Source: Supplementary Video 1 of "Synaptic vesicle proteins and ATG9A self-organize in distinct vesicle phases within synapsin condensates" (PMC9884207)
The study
The authors express synaptic vesicle proteins in COS7 fibroblast-like cells, which do not normally make synapsin or synaptophysin, to model the vesicle clusters of nerve terminals. Cells co-expressing synaptophysin and synapsin contain large droplets, which the paper describes as clusters (condensates) of small vesicles.

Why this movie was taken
It is part of testing the physical nature of these droplets. Live COS7 cells express VAMP2-pHluorin (green; a vesicle membrane protein with a pH-sensitive tag, dimmer at acidic pH), mCherry-synapsin 1a (red) and untagged synaptophysin (not visible). Yellow means green and red overlap. Cells are exposed to 3% 1,6-hexanediol, an alcohol used to probe liquid-like assemblies, then returned to plain imaging buffer; the on-screen text marks washout. Single panel, spinning disk confocal. The printed clock (min:sec) runs from 00:00 to 15:10; frames are about 5 s apart. Scale bar 20 µm.

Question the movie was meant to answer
What happens, if anything, to the distribution of the two labelled proteins during 1,6-hexanediol exposure and after its removal?

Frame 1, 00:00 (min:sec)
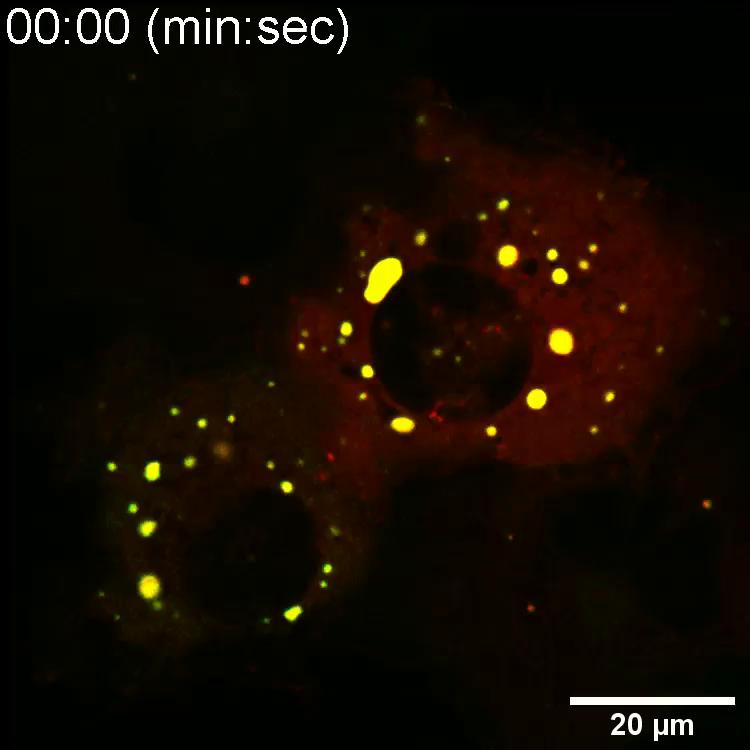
These two COS7 fibroblasts have been given part of a nerve terminal's machinery. Synaptophysin, which is unlabelled here, drives formation of small vesicles, and VAMP2-pHluorin rides in their membranes. Synapsin is a soluble protein with a long disordered tail that binds vesicles and itself through many weak contacts. In terminals, synapsin is thought to hold vesicles in a dense but fluid reserve, and the paper describes the droplets here as similar vesicle clusters.

At the start the system is condensed. VAMP2 and synapsin coincide in compact bodies from below one to a few micrometres across, scattered through the cytoplasm around each unlabelled nucleus. Most of the larger ones are round, as surface tension would make them; an elongated one lies against the nucleus of the upper cell, perhaps moulded by it or formed by a merger. That cell also holds a clear pool of dispersed synapsin, whereas its neighbour has much less, probably reflecting lower expression. VAMP2 shows little signal outside the clusters, as expected of a membrane protein.

Hexanediol weakens hydrophobic contacts. If such contacts hold the clusters together, synapsin should escape into the cytosol and the vesicles should disperse; a solid aggregate or single membrane-bound organelle should resist better.

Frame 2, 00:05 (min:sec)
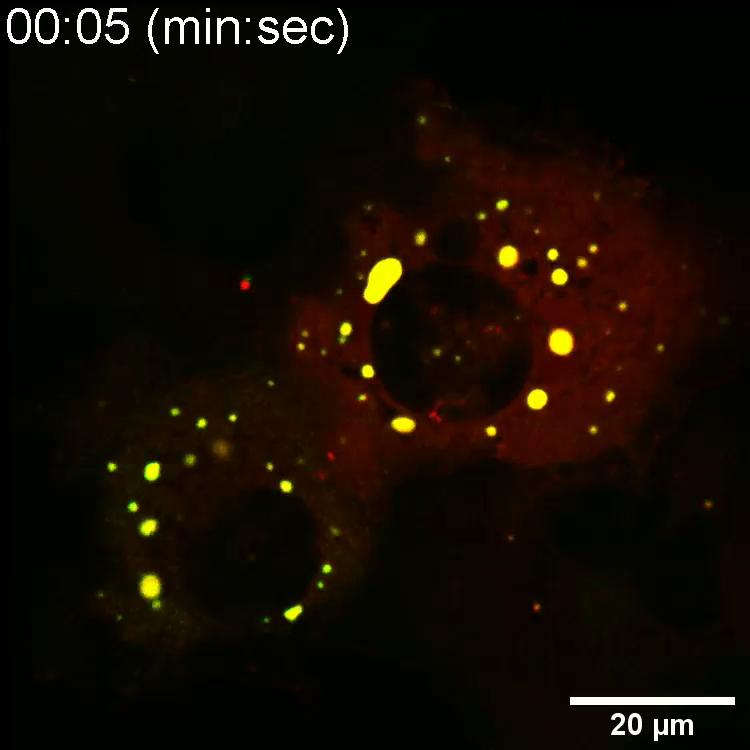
The clusters hold steady over these five seconds. VAMP2 and synapsin remain together in the same bodies, with the same sizes and outlines, and the dispersed synapsin in the upper cell has not risen, so there is no sign yet of synapsin leaving the vesicles. No text marks when hexanediol arrives, so this may simply be the baseline and cannot yet be read as resistance to the drug.

The larger clusters barely move, and the elongated one beside the upper nucleus keeps its shape. A fluid droplet with uneven curvature should round up, but slowly if its contents are viscous or if the nucleus and cytoskeleton confine it, so five seconds cannot separate liquid from solid. The smallest clusters jiggle by a fraction of a micrometre, probably through thermal and motor-driven agitation of the cytoplasm. A few synapsin-rich specks outside the two cells shift a little further; they are probably loose debris or lie in dim neighbours.

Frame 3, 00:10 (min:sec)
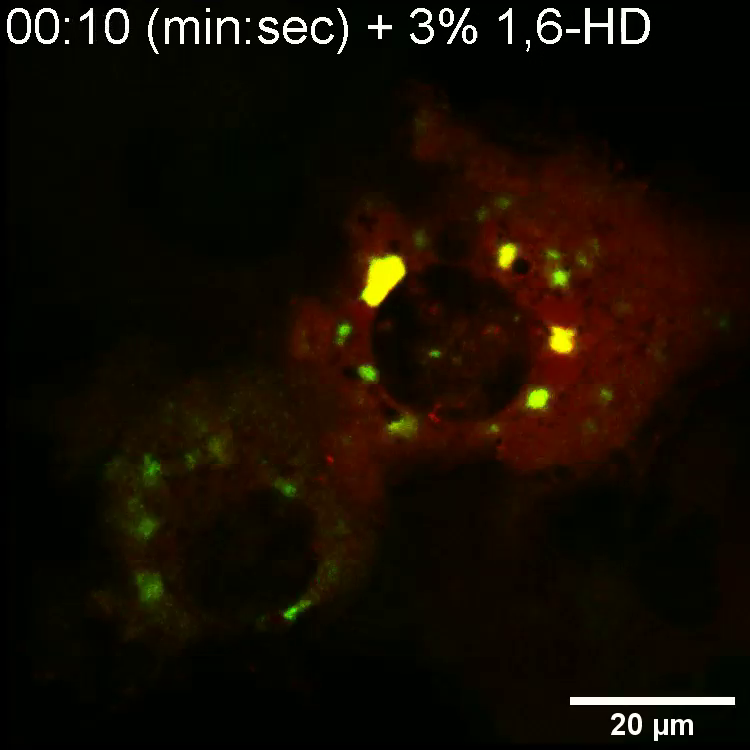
Hexanediol has arrived, and within one five-second interval the clusters begin to come apart, with synapsin leaving first. In the lower cell, bodies that held both proteins are now dim, ragged patches that keep some VAMP2 but have lost most of their synapsin. Several of the smallest clusters in both cells have faded into haze. Synapsin between the clusters of the upper cell rises by about a fifth, and by nearly half in two smooth, VAMP2-free patches beside its nucleus, as expected if freed synapsin floods the cytosol.

The drug is probably breaking synapsin's weak contacts with itself and with vesicles. Freed synapsin diffuses away quickly, whereas vesicles are larger and spread more slowly through crowded cytoplasm. The largest clusters in the upper cell still hold both proteins, though their edges are now uneven; a larger body should take longer to dissolve, and more synapsin may also stabilise it. Focus drift or acid quenching of pHluorin would not by itself explain this selective loss of synapsin. The clock label confirms that the previous frame was baseline.

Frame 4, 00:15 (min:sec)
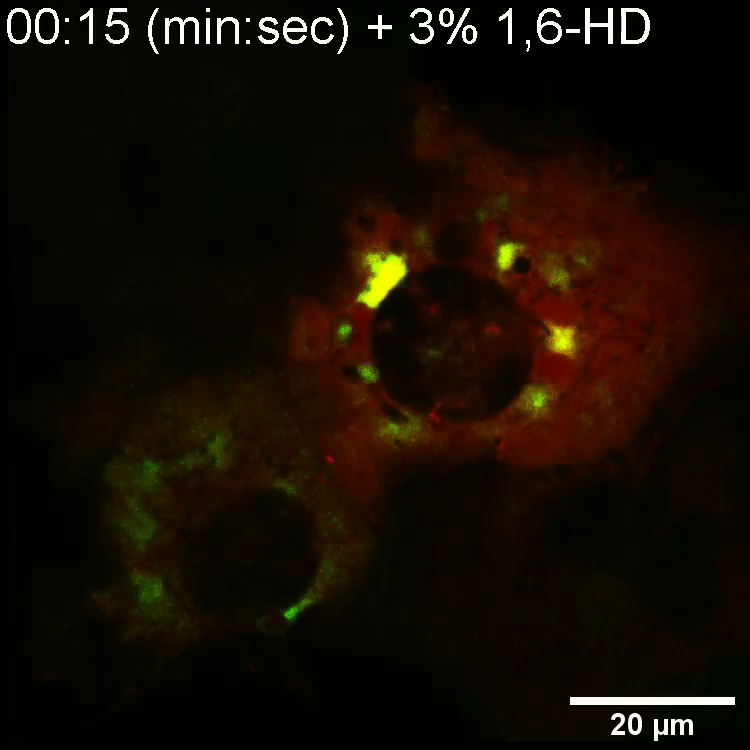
The vesicles themselves are now dispersing, following the synapsin. In the lower cell, separate VAMP2 patches spread and blur into a faint band around the nucleus, although one streak against the nuclear edge persists. In the upper cell, the cluster below the nucleus widens by a micron or two as it dims, and another keeps a small core inside a VAMP2 halo. Such halos argue that vesicles are drifting out, since quenching of pHluorin would dim a cluster in place. A spread of about a micron in five seconds suits small vesicles diffusing through crowded cytoplasm.

The largest cluster is eroding from its cytoplasmic side, where its outer corner is notched and frayed, while its nuclear side stays dense. Hexanediol probably loosens the surface first, and the nucleus blocks escape on the other side. Two other synapsin-rich clusters become ragged and proportionally richer in VAMP2, so synapsin is now leaving the larger bodies too.

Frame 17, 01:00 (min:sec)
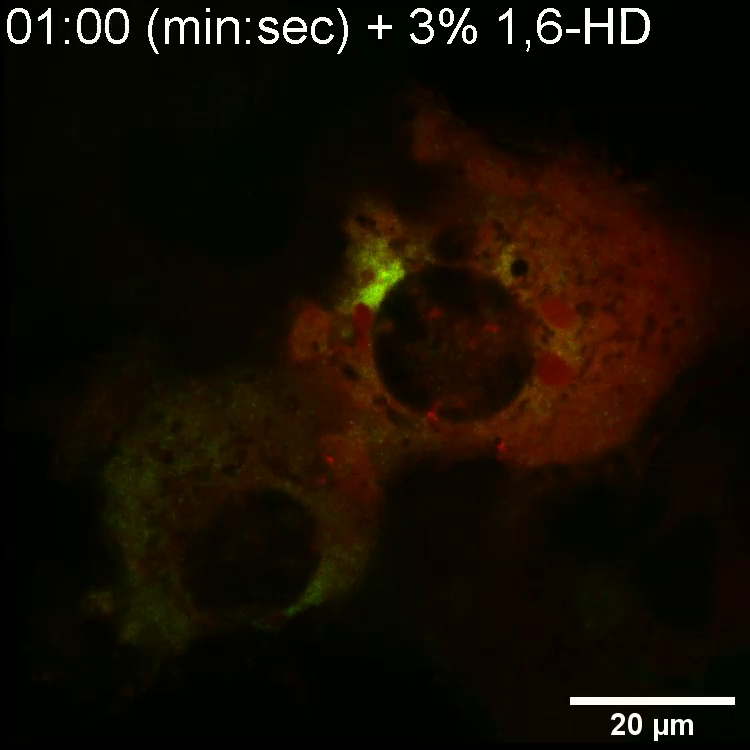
The vesicle clusters have now almost completely dissolved, and size and position seem to set how long each lasted. In the upper cell, most smaller clusters fade into speckled VAMP2 haze within about ten seconds, and one beside a dark vacuole lasts roughly half a minute. The largest shrinks toward the nucleus, loses synapsin before VAMP2, then breaks into a loose, grainy cloud. That order fits the weakening of synapsin's contacts first, with vesicles then drifting off.

The lower cell's last VAMP2 streak also softens and spreads. VAMP2 now mottles the cytoplasm of both cells without lining their edges, so the vesicles are probably dispersing as intact carriers, not fusing with the plasma membrane.

The smooth synapsin-containing bodies beside the upper nucleus stand out as VAMP2 spreads around but not into them. They already lacked VAMP2 at the start, took up nearly half as much synapsin again when the clusters broke, and have since lost a little of it. They therefore behave as pockets that soluble synapsin enters freely and vesicles do not, and so as a gauge of the free synapsin pool; what structure keeps vesicles out is not shown.

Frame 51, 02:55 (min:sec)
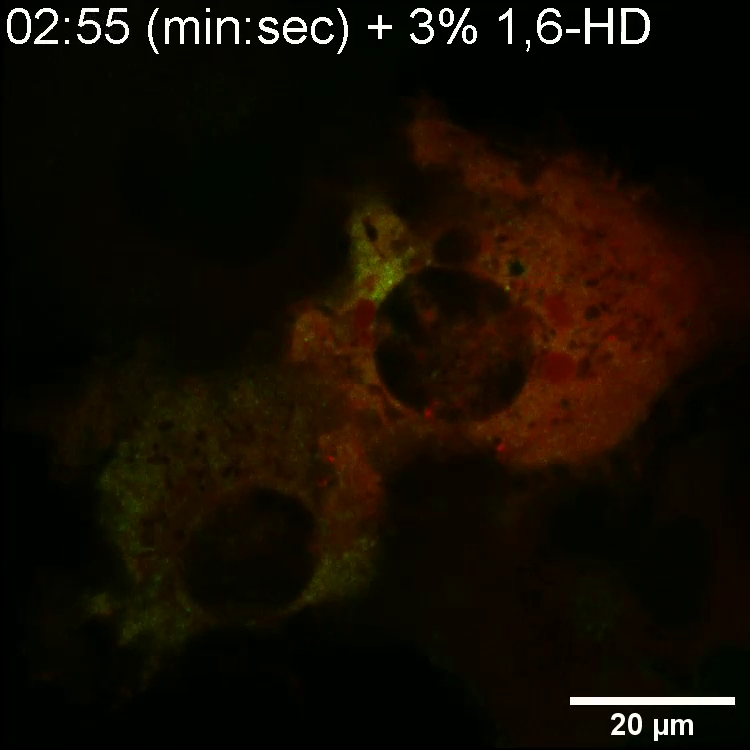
Vesicle dispersal has moved from fast cluster breakup to slow mixing. In the upper cell, the core of the VAMP2 cloud left by the largest cluster loses nearly half its signal over two minutes, while VAMP2 in the surrounding pocket rises slightly and the cytoplasm beyond the nucleus takes on a finely speckled mixture with synapsin. Total VAMP2 signal in each cell stays within about 5%, so bleaching explains little of the fading and the vesicles are mostly being redistributed. The lower cell's streak likewise spreads from the nuclear edge into nearby cytoplasm.

Synapsin already looks nearly uniform and changes little, as expected of a soluble protein that mixes quickly. Vesicles probably lag because they are larger and this cloud sits in a pocket between nucleus and cell edge, with little room to escape.

No clusters re-form while hexanediol remains. The smooth synapsin-containing bodies persist, still lacking VAMP2 and now only about as synapsin-rich as the cytosol, which favours vesicle-excluding compartments over condensed synapsin.

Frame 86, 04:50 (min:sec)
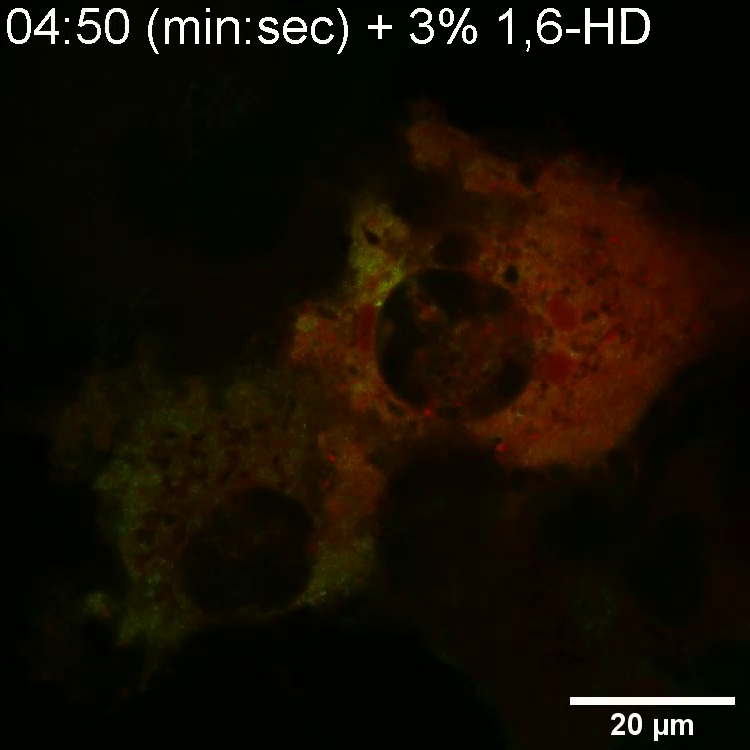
The system is settling into a dispersed state while hexanediol remains, with only slow mixing left. In the upper cell, the VAMP2 cloud in the pocket beside the nucleus thins by about another third over these two minutes but does not vanish, while total VAMP2 in the cell does not fall, so vesicles are still leaking out of the pocket. The lower cell's VAMP2-rich patches hold steady; some VAMP2 there may sit in larger membranes that cannot diffuse away.

Synapsin stays spread through the cytosol and does not gather on the remaining VAMP2, so vesicles and synapsin being present together is not enough to rebuild clusters under the drug. The smooth VAMP2-poor bodies beside the upper nucleus keep their size and place.

The thin cytoplasm between the upper nucleus and the cell's lower edge goes on losing synapsin signal while the thick cytoplasm does not. Hexanediol may be making thin parts of the cell draw back or flatten, although a slow focus drift would also dim thin regions first. Dark vacuole-like spaces in the lower cell also look slightly larger, possibly mild stress. The main cell bodies stay in place, leaving reversal testable after washout.

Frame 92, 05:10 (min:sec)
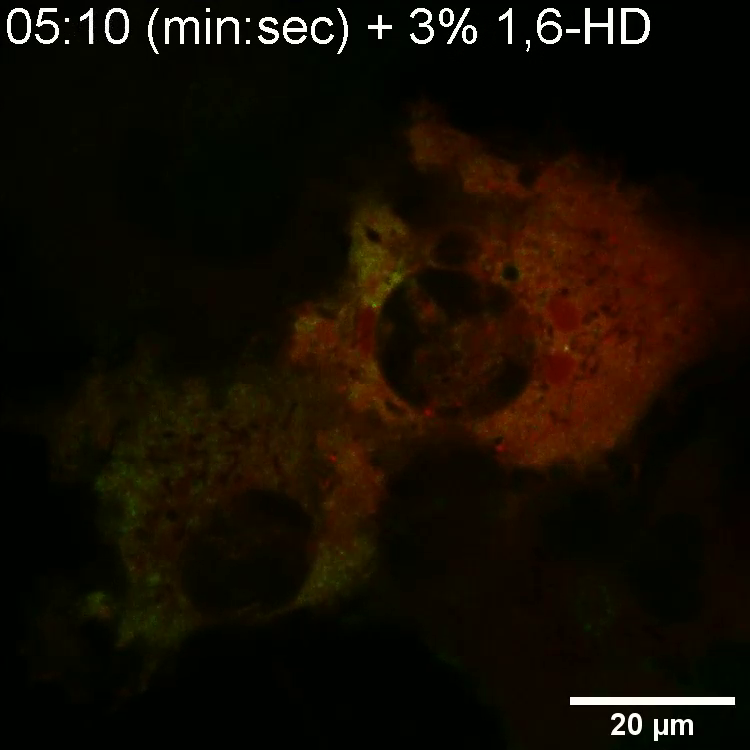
The dispersed state holds for another twenty seconds, with hexanediol still marked as present. Synapsin stays spread through the cytosol of both cells, and VAMP2 remains a diffuse haze, richest in the same pockets beside the nuclei. Mixing therefore seems close to a plateau, with vesicles in those pockets either exchanging very slowly or partly held in larger membranes.

One small spot carrying VAMP2 appears between the two smooth synapsin-containing bodies beside the upper nucleus at about 05:05 and is still there five seconds later. Single spots like it also showed up in the same gap at 01:25 and about 04:30, deep in the drug period, so it is more probably an endosome or carrier passing through the optical section than vesicles beginning to regroup. Real re-clustering should produce many such spots, with synapsin gathering in them.

The dark vacuole-like spaces in the lower cell do not change over these seconds, so any mild stress they report is not progressing quickly.

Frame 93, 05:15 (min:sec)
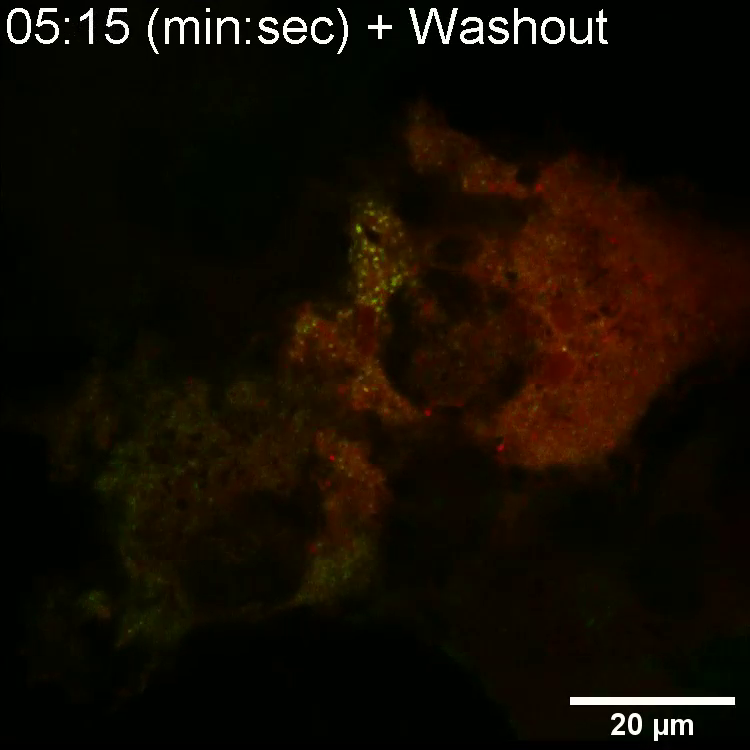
Washing out hexanediol lets synapsin and vesicles condense again, within one five-second interval. In the upper cell, the VAMP2-rich pocket beside the nucleus breaks from smooth haze into about thirty submicron puncta, most carrying both proteins, and the haze of both proteins between them falls. Fewer, fainter ones appear in the adjoining lobe and below the nucleus, and only weak specks in the lower cell.

With the drug diluted, synapsin's weak contacts probably become favourable again, and clusters nucleate at many sites at once, first where vesicles are most concentrated. Neighbouring vesicles need to travel only a fraction of a micron, so assembly can be this fast. The nuclear outline blurs and both signals dip slightly, suggesting a small focus shift, but that would not readily create so many double-labelled puncta.

Rapid reversal argues that hexanediol had not destroyed the vesicles or synapsin. The smooth synapsin-containing bodies gain no VAMP2 and lose about 15% of their synapsin in this single step, more than the broad cytoplasm does. That fits pockets open to soluble synapsin, whose free pool is being drawn into clusters, although the focus shift may account for part of the drop.

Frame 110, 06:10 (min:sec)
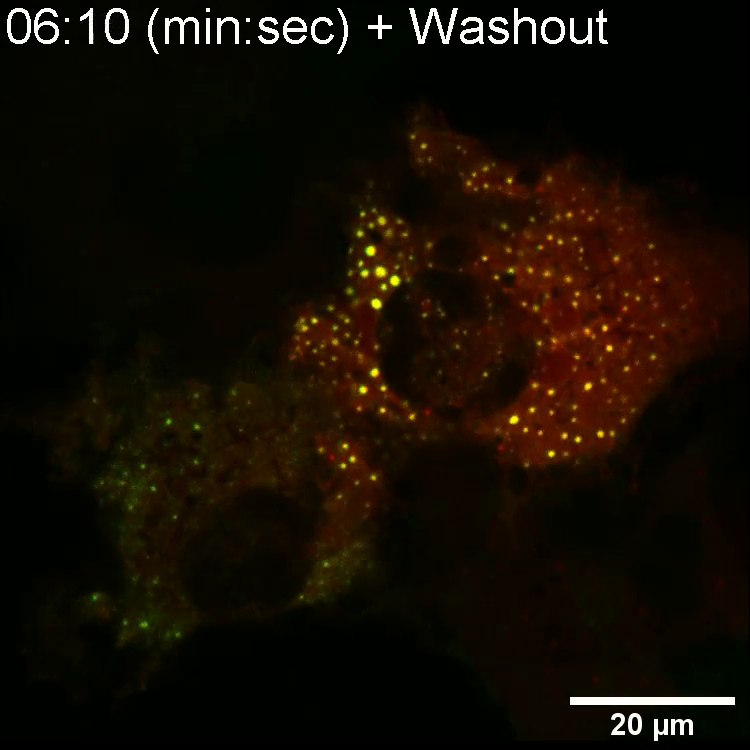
Condensation spreads through the whole upper cell and then gives way to coarsening. Within about ten seconds, double-labelled puncta appear across its cytoplasm. As they brighten, the haze of dispersed VAMP2 falls, most in the vesicle-rich pocket, while dispersed synapsin stays nearly level: vesicles are being used up, but synapsin is in excess. In the pocket, the crowd of submicron puncta becomes fewer, round droplets of about a micron. Some look elongated and are round about ten seconds later, suggesting liquid-like merging, though single fusions are hard to resolve and capture of loose vesicles probably contributes.

The clusters are smaller and more scattered than at the start, so the vesicles appear to reassemble where mixing left them, not on a fixed scaffold.

The lower cell lags, gaining only small, faint puncta after about half a minute. These carry synapsin as well as VAMP2, in a somewhat lower proportion than in the upper cell, so they are probably the same kind of cluster, slowed by scarce synapsin. A synapsin-rich arm beside the lower nucleus condenses on the upper cell's schedule instead. Its synapsin is about twice its neighbour's across a sharp edge, which a soluble protein could not maintain within one cytosol, so it is probably an extension of the upper cell.

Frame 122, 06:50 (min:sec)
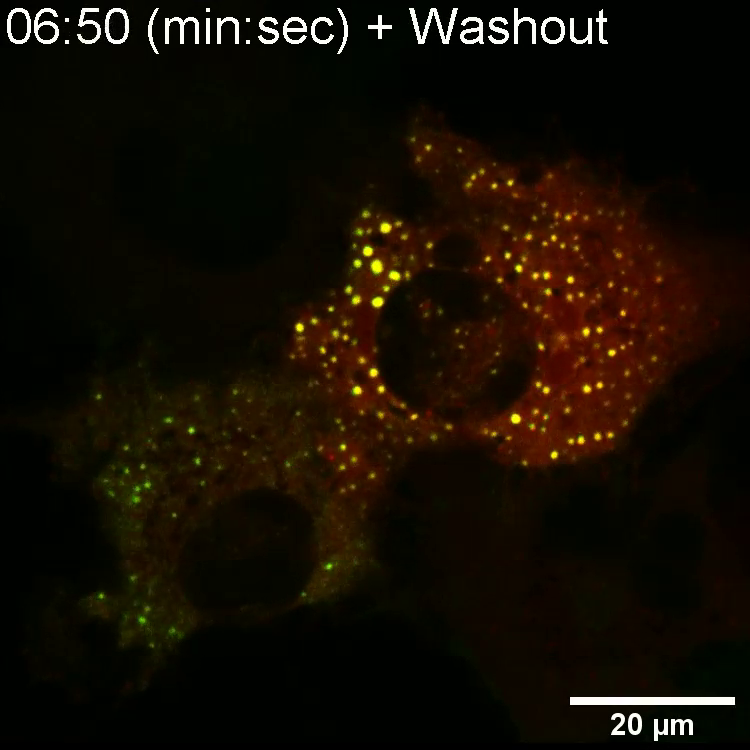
The upper cell's clusters have shifted from forming to coarsening, with the clearest signs so far that they behave as liquid. In the vesicle-rich pocket beside the nucleus, two touching droplets form a joined shape at about 06:25 and a single larger, round body five seconds later. Near the pocket's tip, another irregular body rounds up between about 06:30 and 06:45. Surface tension probably drives this, with vesicles rearranging inside the droplet; an aggregate of locked vesicles should keep its lumpy outline. Movement through the optical section could mimic one such event, but less easily the repeated join-and-round sequence.

Elsewhere in the upper cell, droplets grow brighter but stay small and separate, probably because they rarely meet.

The lower cell is still catching up. Its puncta become brighter and more numerous, including one beside its nucleus. They gain both proteins together, at about four-fifths of the synapsin-to-VAMP2 proportion seen across the upper cell's broad cytoplasm. Their greener look exaggerates this, because little dispersed synapsin surrounds them. Scarce synapsin probably slows assembly more than it changes what is assembled, although a small focus change may also sharpen the puncta.

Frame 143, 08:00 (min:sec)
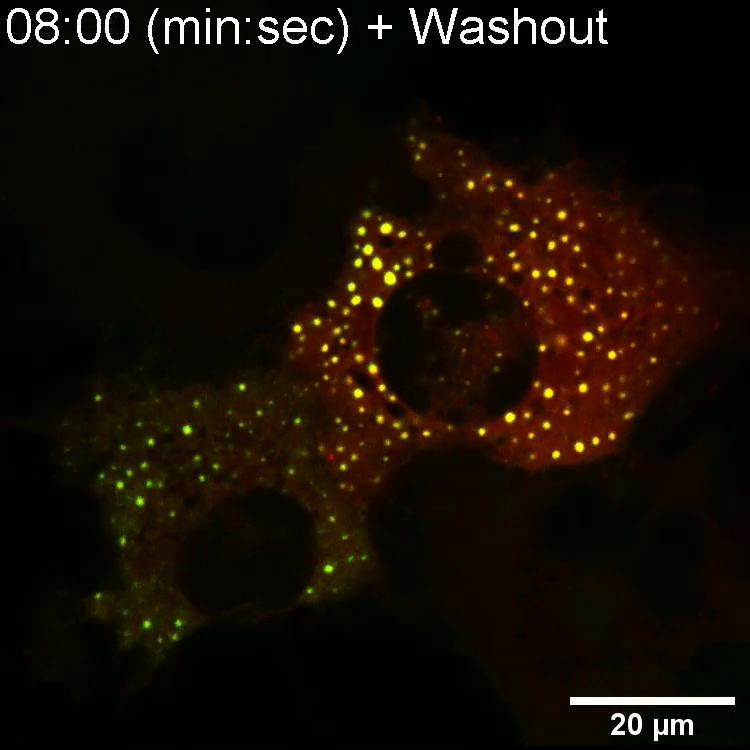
The upper cell's droplets keep coarsening, now mainly through occasional mergers. In the vesicle-rich pocket, a droplet against the nucleus takes in a small neighbour and is one larger, round droplet by about 07:35, and another near the pocket's tip looks elongated at 07:25 but round ten seconds later. Along the cell's lower margin, a close pair gives way to one bigger droplet by about 07:00. Across the broad cytoplasm, droplets become fewer and brighter. Collisions probably dominate, although loose vesicles may also leave small clusters and join larger ones, or some puncta may leave focus.

The lower cell is still adding clusters while its first ones begin to coarsen: in its most crowded patch specks merge into fewer, rounder bodies, yet over the whole cell the clusters become more numerous and larger. Synapsin and VAMP2 rise together in nearly constant proportion. Scarce synapsin therefore probably delays assembly without preventing it, and the shared gain makes endosomes an unlikely identity for most of these puncta.

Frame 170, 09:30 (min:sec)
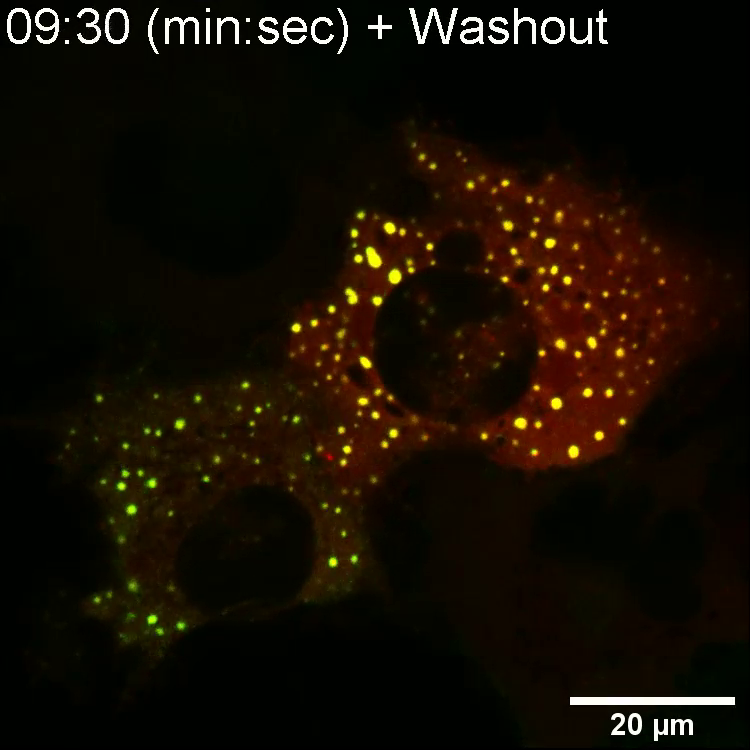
The upper cell's vesicle droplets keep coarsening by collision and fusion, now at a slower, stepwise pace. A droplet at the lower edge of its nucleus stretches toward a small neighbour at 08:15 and is compact again by 08:30. Near the cell's lower margin, two droplets draw together by about 09:00 and have become one larger, round body by 09:30. These sequences again suggest that vesicles can rearrange inside a droplet while synapsin's weak contacts keep it together.

In the vesicle-rich pocket, two of the larger droplets touch by 09:15 but still form an elongated, waisted body at 09:30. Bigger droplets should take longer to round up because more material must flow, although these two might only be adhering; later rounding would settle that.

The lower cell follows the same course: its faint specks thin out, leaving fewer, more distinct clusters, still richer in VAMP2 than the upper cell's. As droplets become fewer and farther apart, encounters probably limit further growth in both cells.

